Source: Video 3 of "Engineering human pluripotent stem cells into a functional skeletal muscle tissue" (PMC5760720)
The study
The authors derive myogenic progenitors from human embryonic and induced pluripotent stem cells by transient, doxycycline-inducible Pax7 expression, embed them in a fibrin-based hydrogel to make cylindrical muscle bundles ("iSKM bundles"), and test their structure and function in culture and after implantation in mice.

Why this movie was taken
It is part of the functional tests of bundles in culture. A bundle at 2 weeks of differentiation is filmed in relation to acetylcholine application (in the paper, a 10 mM bolus into the bath). The cells carry the calcium indicator GCaMP6 under the MHCK7 promoter (brighter when calcium rises), shown in greyscale. Single panel; no structures are labelled. The print reads "10x speed"; there is no clock or scale bar, and the frame interval is not stated for this movie. The stem cell line (H9 or TRiPS) and the moment of acetylcholine addition relative to the first frame are not stated.

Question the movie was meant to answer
Does the calcium signal in the bundle change with acetylcholine, and if so, where and with what time course?

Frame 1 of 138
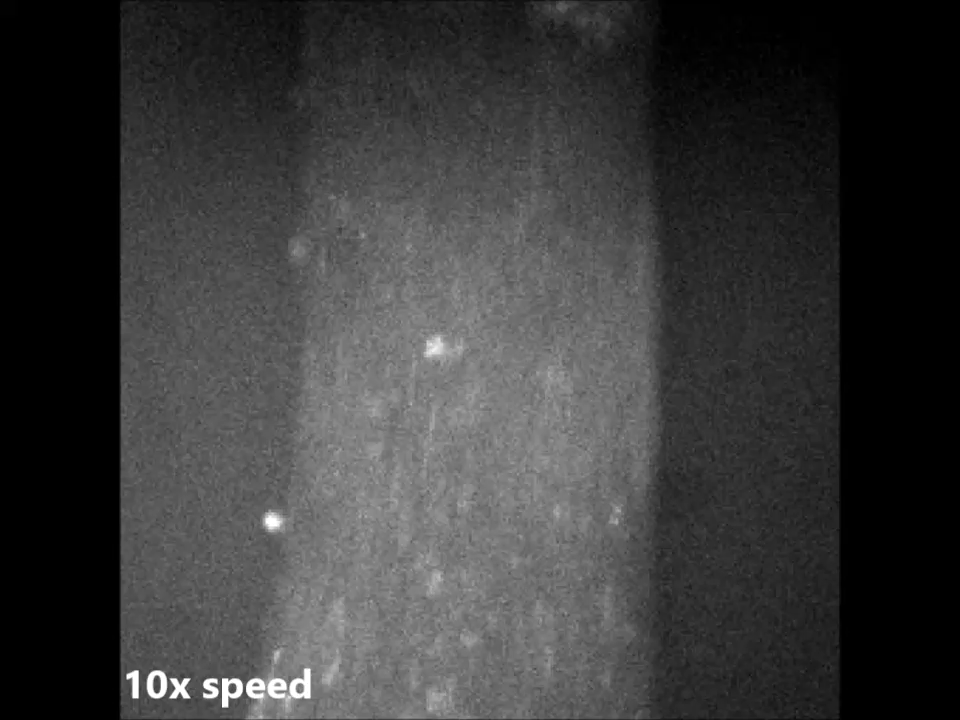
This is a bundle of human myotubes, multinucleated cells formed by fusion of myogenic progenitors and held in fibrin. MHCK7 is a muscle promoter, so GCaMP6 should mainly report calcium in the differentiated muscle cells. In skeletal muscle generally, acetylcholine opens nicotinic receptors, and sodium entry depolarizes the membrane. The voltage sensor Cav1.1 then opens ryanodine receptors, releasing calcium from the sarcoplasmic reticulum. Calcium binds troponin to allow contraction, and SERCA pumps it back. No nerve is described here, so bath acetylcholine stands in for the motor neuron, testing whether the myotubes carry working receptors coupled to calcium release. At 10 mM the agonist is far above what receptors need, so they might also desensitize.

The bundle appears to be at or near resting calcium: its GCaMP6 signal is dim and diffuse, only modestly above the surroundings, with faint streaks along its long axis that fit aligned myotubes. No myotube stands out brightly along its length. The few compact bright spots, including one at the bundle's edge, are probably rounded or damaged cells with high calcium, or autofluorescent debris; short, elongated brighter patches toward one end may be individual muscle cells. One frame cannot show whether acetylcholine is already present, but it gives a baseline for comparison.

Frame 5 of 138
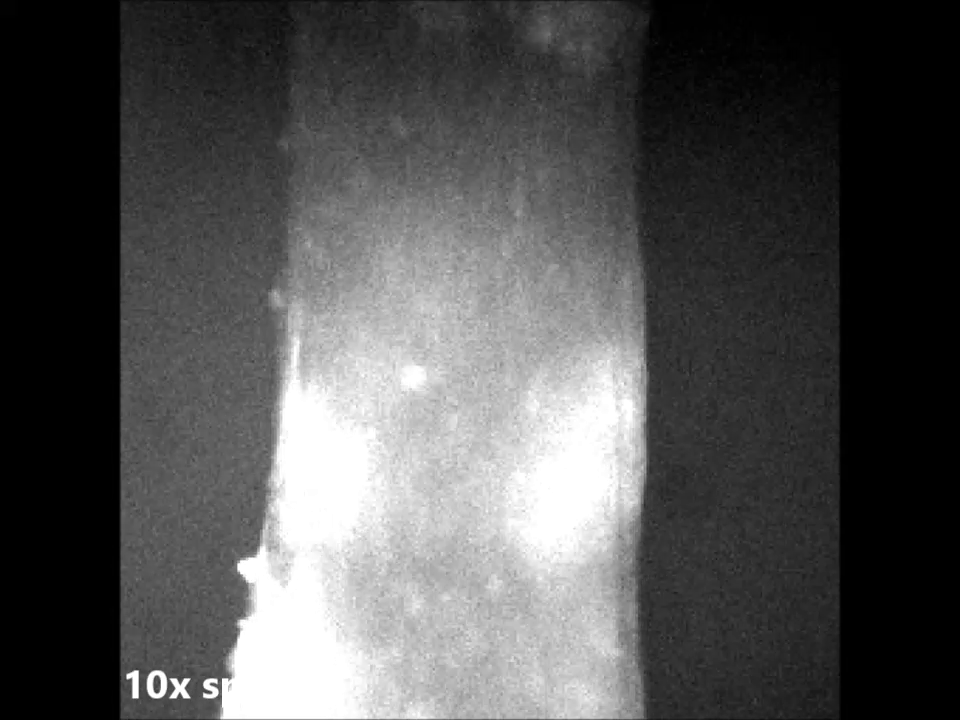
The myotubes are now releasing calcium strongly and have begun to contract, as expected if acetylcholine has just reached them. After a brief quiet stretch, GCaMP6 rises first at one flank toward one end of the bundle and weakly in a patch on each side, then climbs within a frame or two until the brightest regions saturate, so their true peaks cannot be read. The smooth patches probably blend light from many deeper myotubes, while a thin bright strand along the edge may be a single fibre.

The opposite end brightens much less. The bolus may arrive unevenly, or receptor density, maturity, reporter level or illumination may differ along the bundle. Near-simultaneous starts in separated patches favour a shared stimulus over cell-to-cell spread.

Landmarks shift toward the most active end, further along the flank that lit first than in the centre. This unequal movement suggests that calcium is driving shortening, rather than simple drift of the whole bundle.

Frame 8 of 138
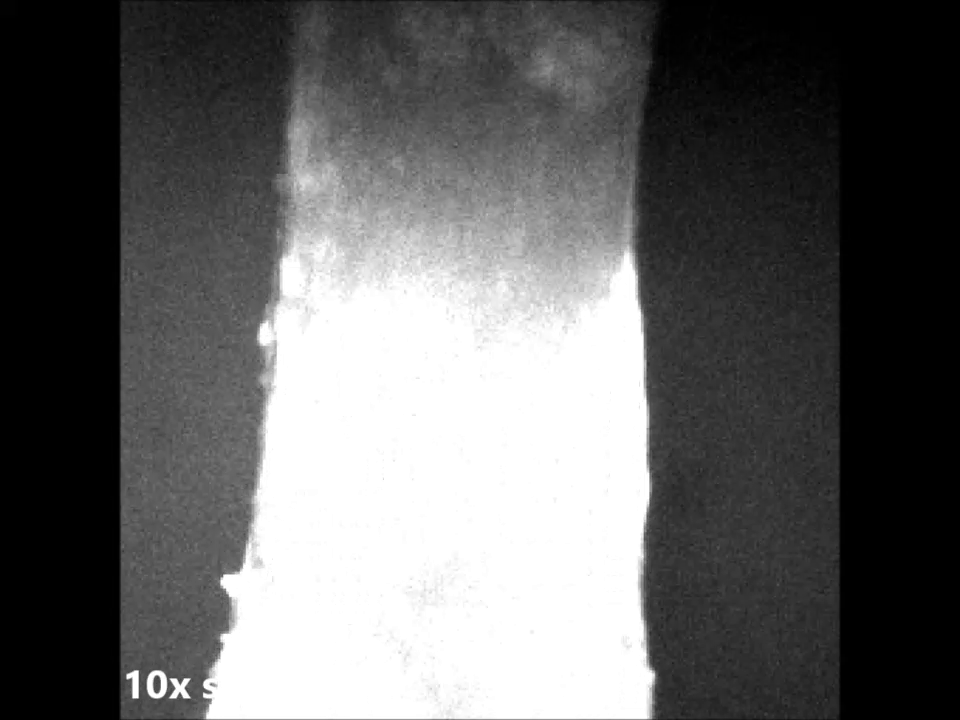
Calcium release has now recruited most myotubes in the active part of the bundle, and they are shortening against its quieter end. GCaMP6 spreads from the flank patches inward until they merge, with the centre saturating last. That order fits acetylcholine diffusing from the bath through fibrin to deeper fibres, although peripheral myotubes may simply be denser or more mature, and scattered light could exaggerate the spread. No region that lit has dimmed, which suggests sustained or repeated depolarization rather than one brief twitch, but saturation could hide a partial fall.

Mechanically, edge landmarks spanning the active region draw roughly 9% closer together. Those along the dim end keep their spacing and slide together toward it, as does a cell cluster deeper in that end, so it is probably being pulled passively. The bright end also widens slightly, as expected for muscle shortening at constant volume; an outward-moving edge landmark argues against glare alone. Part of the dim end's darkness is weaker illumination, since the medium beside it is darker too. Yet its core has risen only about 1.4- to 1.7-fold above its own resting level, so the response there is weaker or later; why is unresolved.

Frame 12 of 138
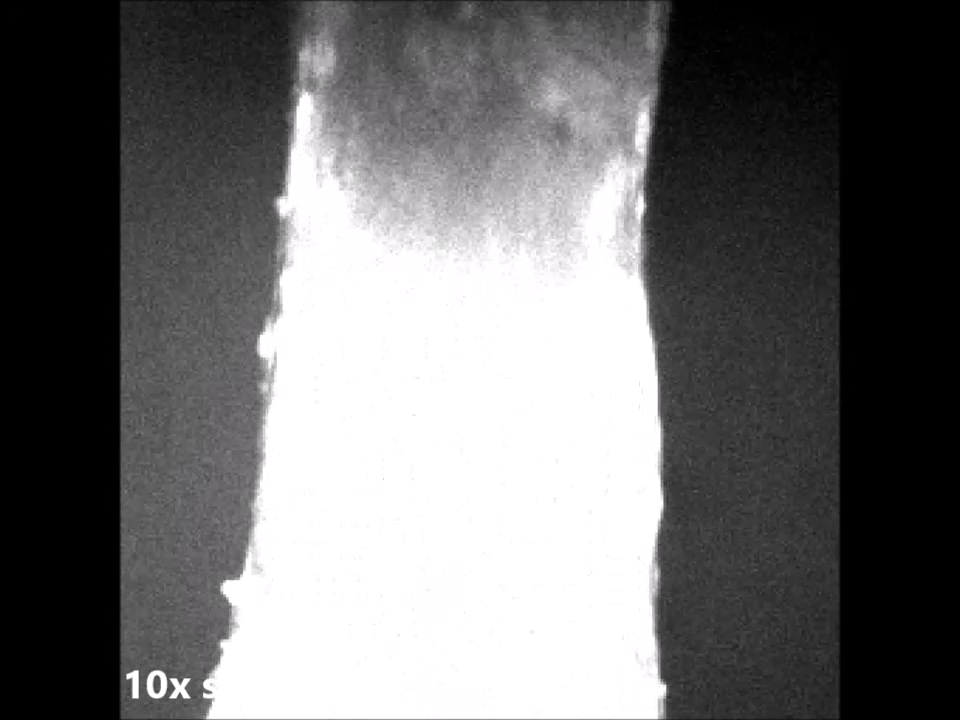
Acetylcholine's effect is now reaching myotubes that had stayed quiet, so at least part of the dim end was responding late rather than unable to respond. Along one flank, small patches of GCaMP6 signal rise first and fuse with the active region. Slightly later, separate elongated strands light along the opposite flank, probably individual myotubes or small groups. Their discreteness argues against glare, and the advance runs against the tissue's movement, so bright cells are not simply being carried there. The core between them lags again, which fits agonist arriving from the bath and penetrating slowly, though a sparser or less mature core remains possible.

Shortening follows calcium into this zone: two edge landmarks bordering it draw about 8% closer, against only about 1–2% farther into the already active region. This revises the passive-pull reading for this stretch. The bundle also widens further, while the active region stays saturated, so calcium probably remains high and relaxation has not visibly begun.

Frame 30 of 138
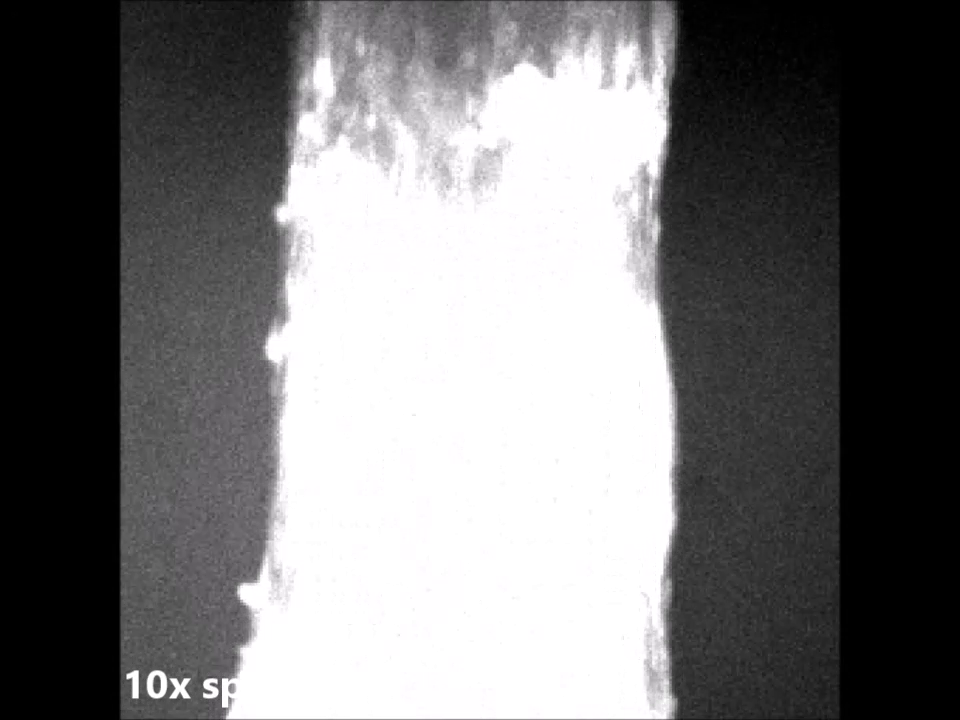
Acetylcholine is still recruiting myotubes toward the dim end, but the outermost fibres that lit earlier now show the first signs of calcium recovery. A group inside one flank switches on ahead of the main active region, saturates and merges with it within a few frames. Recruitment then slows, with axial streaks, probably single myotubes or small groups, filling in beyond this group and across the lagging core. This mosaic fits agonist spreading inward, plus differences between myotubes in threshold or maturity, better than one smooth wave.

Several strips along both edges meanwhile fall below saturation, and the one beside the newly recruited group widens steadily. SERCA uptake may be outpacing release there as receptors desensitize or Cav1.1 inactivates under sustained depolarization; less light scattered from below, or movement, could contribute.

Mechanically, edge landmarks in the active region hold their spacing, while those bordering the newly recruited zone close about 4–5% more, nearly all within the first few frames. The bundle shifts sideways more at its bright end, so it bends slightly. Landmarks stop travelling toward the bright end near frame 24 and have slipped back a little by frame 30, so shortening has peaked, though the spacing itself shows no clear relaxation.

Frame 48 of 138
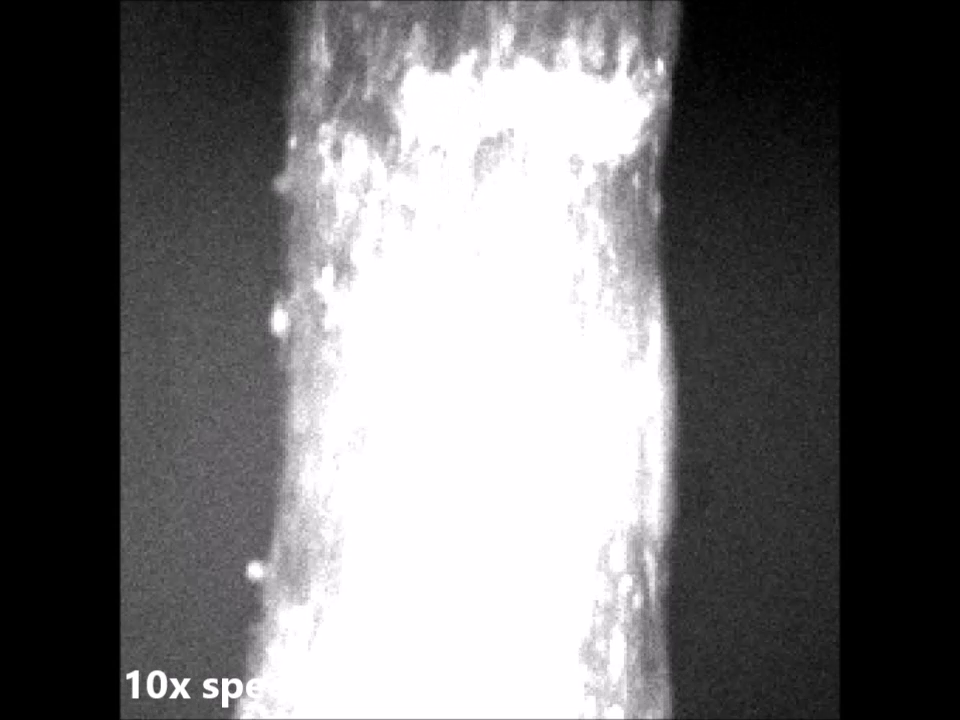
The outer myotubes are now clearing calcium, and the bundle is probably starting to relax. GCaMP6 falls below saturation in strips along both flanks that widen inward steadily, breaking into axial streaks and patches, so neighbouring myotubes recover at different rates. The core stays saturated, as do most myotubes recruited late near the dim end. This roughly first-on, first-off order fits longer exposure bringing receptor desensitization or Cav1.1 inactivation, with SERCA then outpacing release. Local loss of acetylcholine as the bolus disperses or is hydrolysed is also possible, and the thicker core stacks more light, so it may be falling unseen.

Recruitment has nearly ended: a lagging gap in the core filled early in the interval, then the front barely advanced.

Edge landmarks now slide steadily back toward the dim end, reversing their earlier travel, and separate by about 2–3% while the bundle narrows slightly. That suggests early lengthening, although continued pull from late-recruited fibres could add to the sliding.

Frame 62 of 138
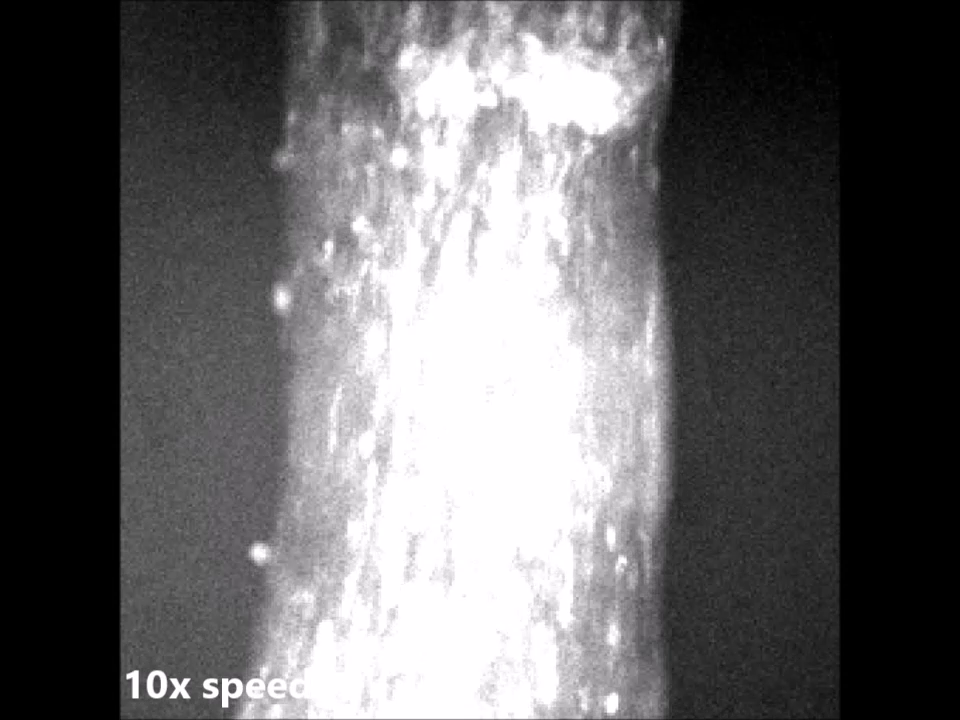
Calcium recovery has now reached the core. GCaMP6 falls below saturation there slowly at first, then faster in the second half of the interval. The flanks dim further as axial gaps open through the core, both at the end that lit first and behind the late-recruited band. These gaps probably follow individual myotubes or small groups clearing calcium at different rates; only a central column stays solidly saturated.

The late band shrinks and splits but largely outlasts its surroundings, which fits fibre-by-fibre receptor desensitization or Cav1.1 inactivation timed from each cell's own onset. First-on, first-off is only approximate, though: core tissue just behind that band, which lagged, is already dimming, perhaps because its cells are sparser or responded weakly. The front does not advance relative to the tissue.

Relaxation is clearer in the early-active region: its landmarks slide toward the dim end and separate by another 2–4% as the bundle narrows slightly. The late band slides less than the tissue just behind it, so the stretch between them does not lengthen and may even shorten. Late-responding fibres are therefore probably still holding tension, and their pull remains a plausible contributor to the sliding.

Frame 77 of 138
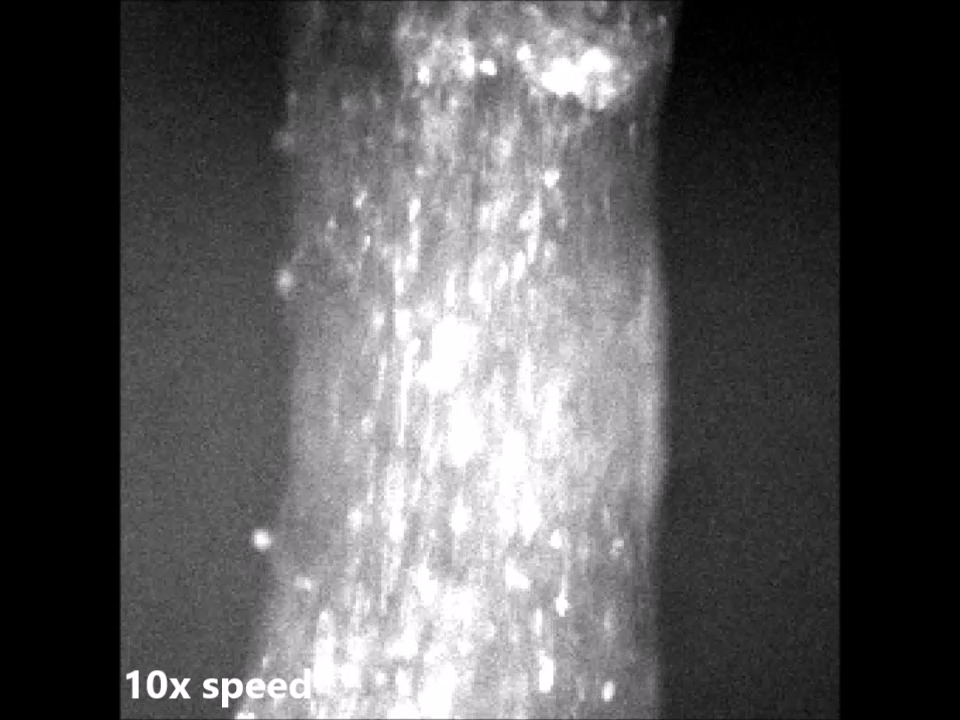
Most myotubes have now brought calcium well down from its peak, and the core has lost its solid saturation. The central column frays into axial streaks, fastest in the first two-thirds of the interval, leaving short strands and patches. Because this happens along much of its length at nearly the same time, calcium there was probably already falling, hidden by saturation and stacked light. The remaining bright strands are probably single myotubes or small groups that clear calcium slowly or carry more GCaMP6; some compact spots may be unhealthy cells.

The late band fades unevenly: one half breaks into small points while the other shrinks but stays saturated, so recovery still depends on local cell properties as well as onset time. No new recruitment appears.

Relaxation continues in the early-active region, which lengthens by about 2% along its edge and nearly 4% across its interior. The late-responding stretch slides with it almost as a unit without lengthening, as expected if fibres there still hold tension. Even the far bright end of the field slides, so tissue beyond the field is changing length too. The tissue still glows above its starting level, so recovery is incomplete.

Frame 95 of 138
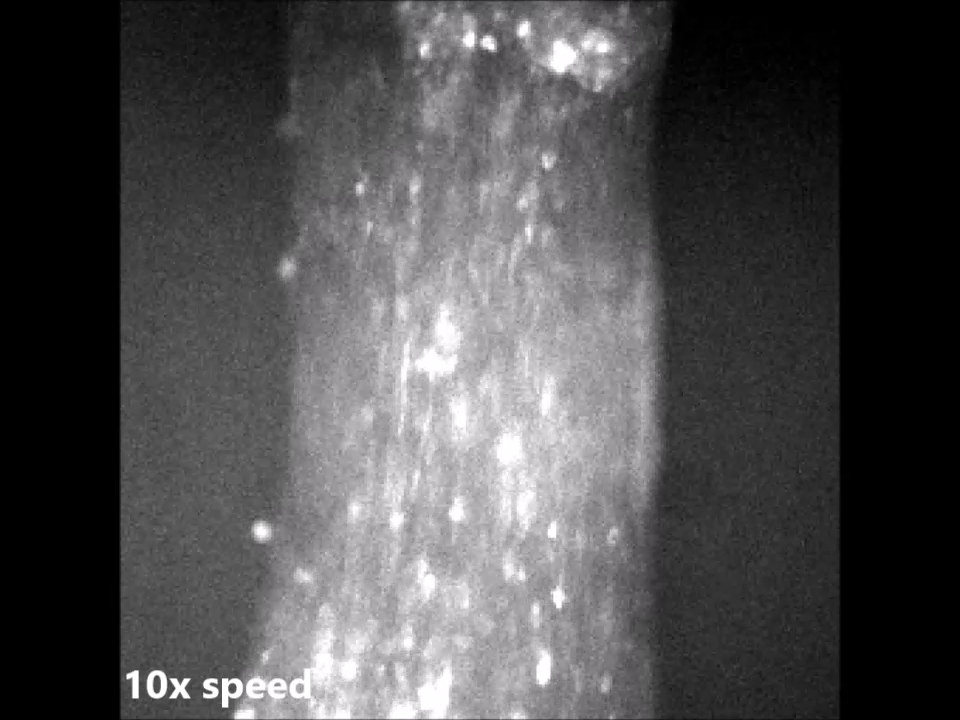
Most myotubes are now approaching resting calcium, as SERCA uptake and any surface extrusion continue to outpace release. The diffuse GCaMP6 glow fades along the whole bundle, faster in the first half of the interval than the second, and no fibre visibly relights. This slowing decline fits pumps working on a shrinking load, although the indicator's nonlinear response and slow calcium unbinding also shape it.

The last saturated core patches shrink to islands and fine axial strands. The stubborn half of the late band breaks into compact spots, so even these late-responding cells are recovering. Neighbouring cells still clear calcium unevenly. The spot on the bundle's edge stays saturated, so it cannot show whether illumination is steady, but the medium beside the bundle barely dims, which argues against a general loss of light. Such persistent spots are probably unhealthy cells or debris.

Edge landmarks bounding the early-active region separate by about another 2%. Spacing along the edge nearer the dim end hardly changes, but cells in the interior there now draw apart by about 2%. With slight narrowing, this suggests that relaxation continues in the early-active muscle and is beginning in the late-responding stretch as its cells lose calcium.

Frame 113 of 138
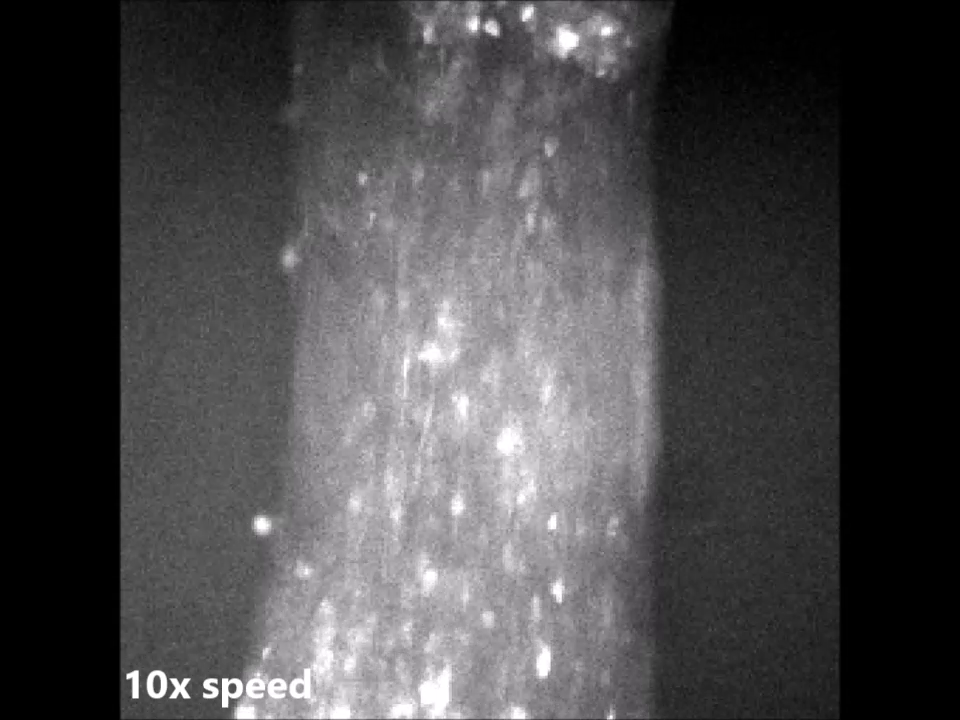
Calcium clearance has reached a slow tail, with SERCA and any surface extrusion removing a small remaining load. The diffuse GCaMP6 glow falls gradually along the bundle, clearly in the tissue just behind the late band, and no myotube relights. The core islands shrink and fine strands lose contrast, while the medium beside the bundle keeps its brightness, so the fall is unlikely to be lost illumination. The absence of a second rise fits receptors that are desensitized or acetylcholine that has gone; this movie cannot separate the two.

Relaxation continues steadily, but its focus has moved. Landmarks in the early-active region now separate by only about 1%, whereas those between it and the late band separate by roughly 3–4%, and the late band slides toward the field's edge. The late-responding muscle there is probably losing tension last, or is being stretched by recoil beyond the field. The bundle's width barely changes, and residual calcium signal remains.

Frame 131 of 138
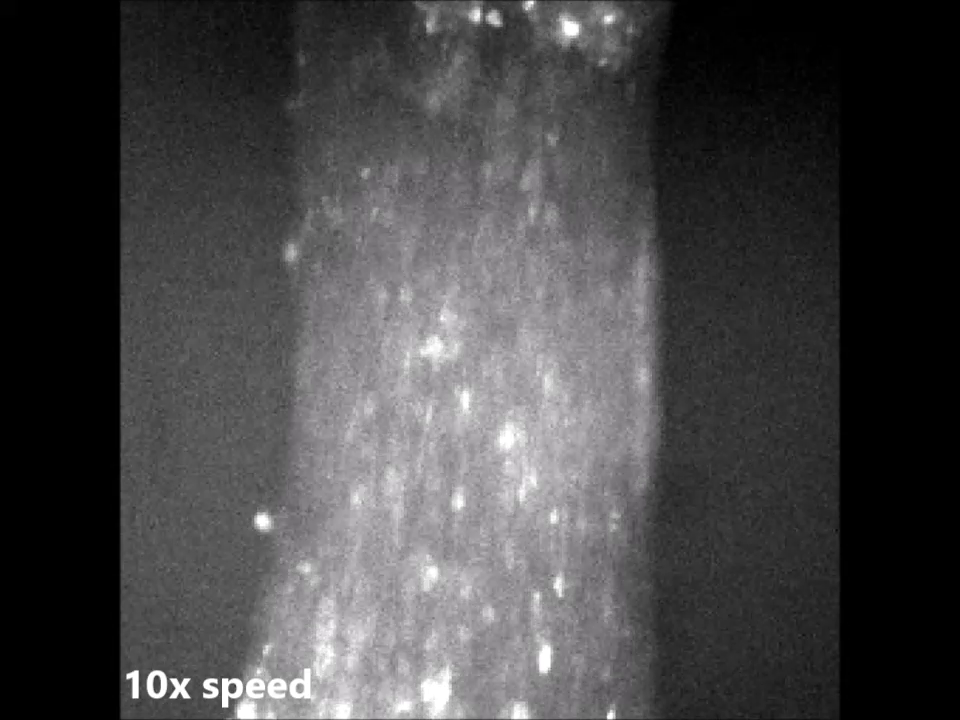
The myotubes are still clearing a residual calcium load, and mechanical relaxation is continuing with it. The diffuse GCaMP6 signal slips a little lower without a distinct fast phase, and fine axial strands in the core lose contrast, consistent with single fibres nearing rest. No myotube relights, so I see no sign of renewed excitation, though this does not show whether the receptors could respond again. The compact spots within the bundle mostly persist, which fits slow-clearing, unhealthy or strongly GCaMP6-expressing cells rather than coordinated release.

The late-responding stretch still lengthens most: its bright cells move toward the field's edge, and tissue between them and the early-active region extends by about 3%, against about 1% within that region. This supports late relaxation there, although passive recoil from beyond the field remains possible. The bundle narrows at most slightly. Its glow is still about 30% brighter than in the first frame, so recovery is slowing well before it reaches baseline.

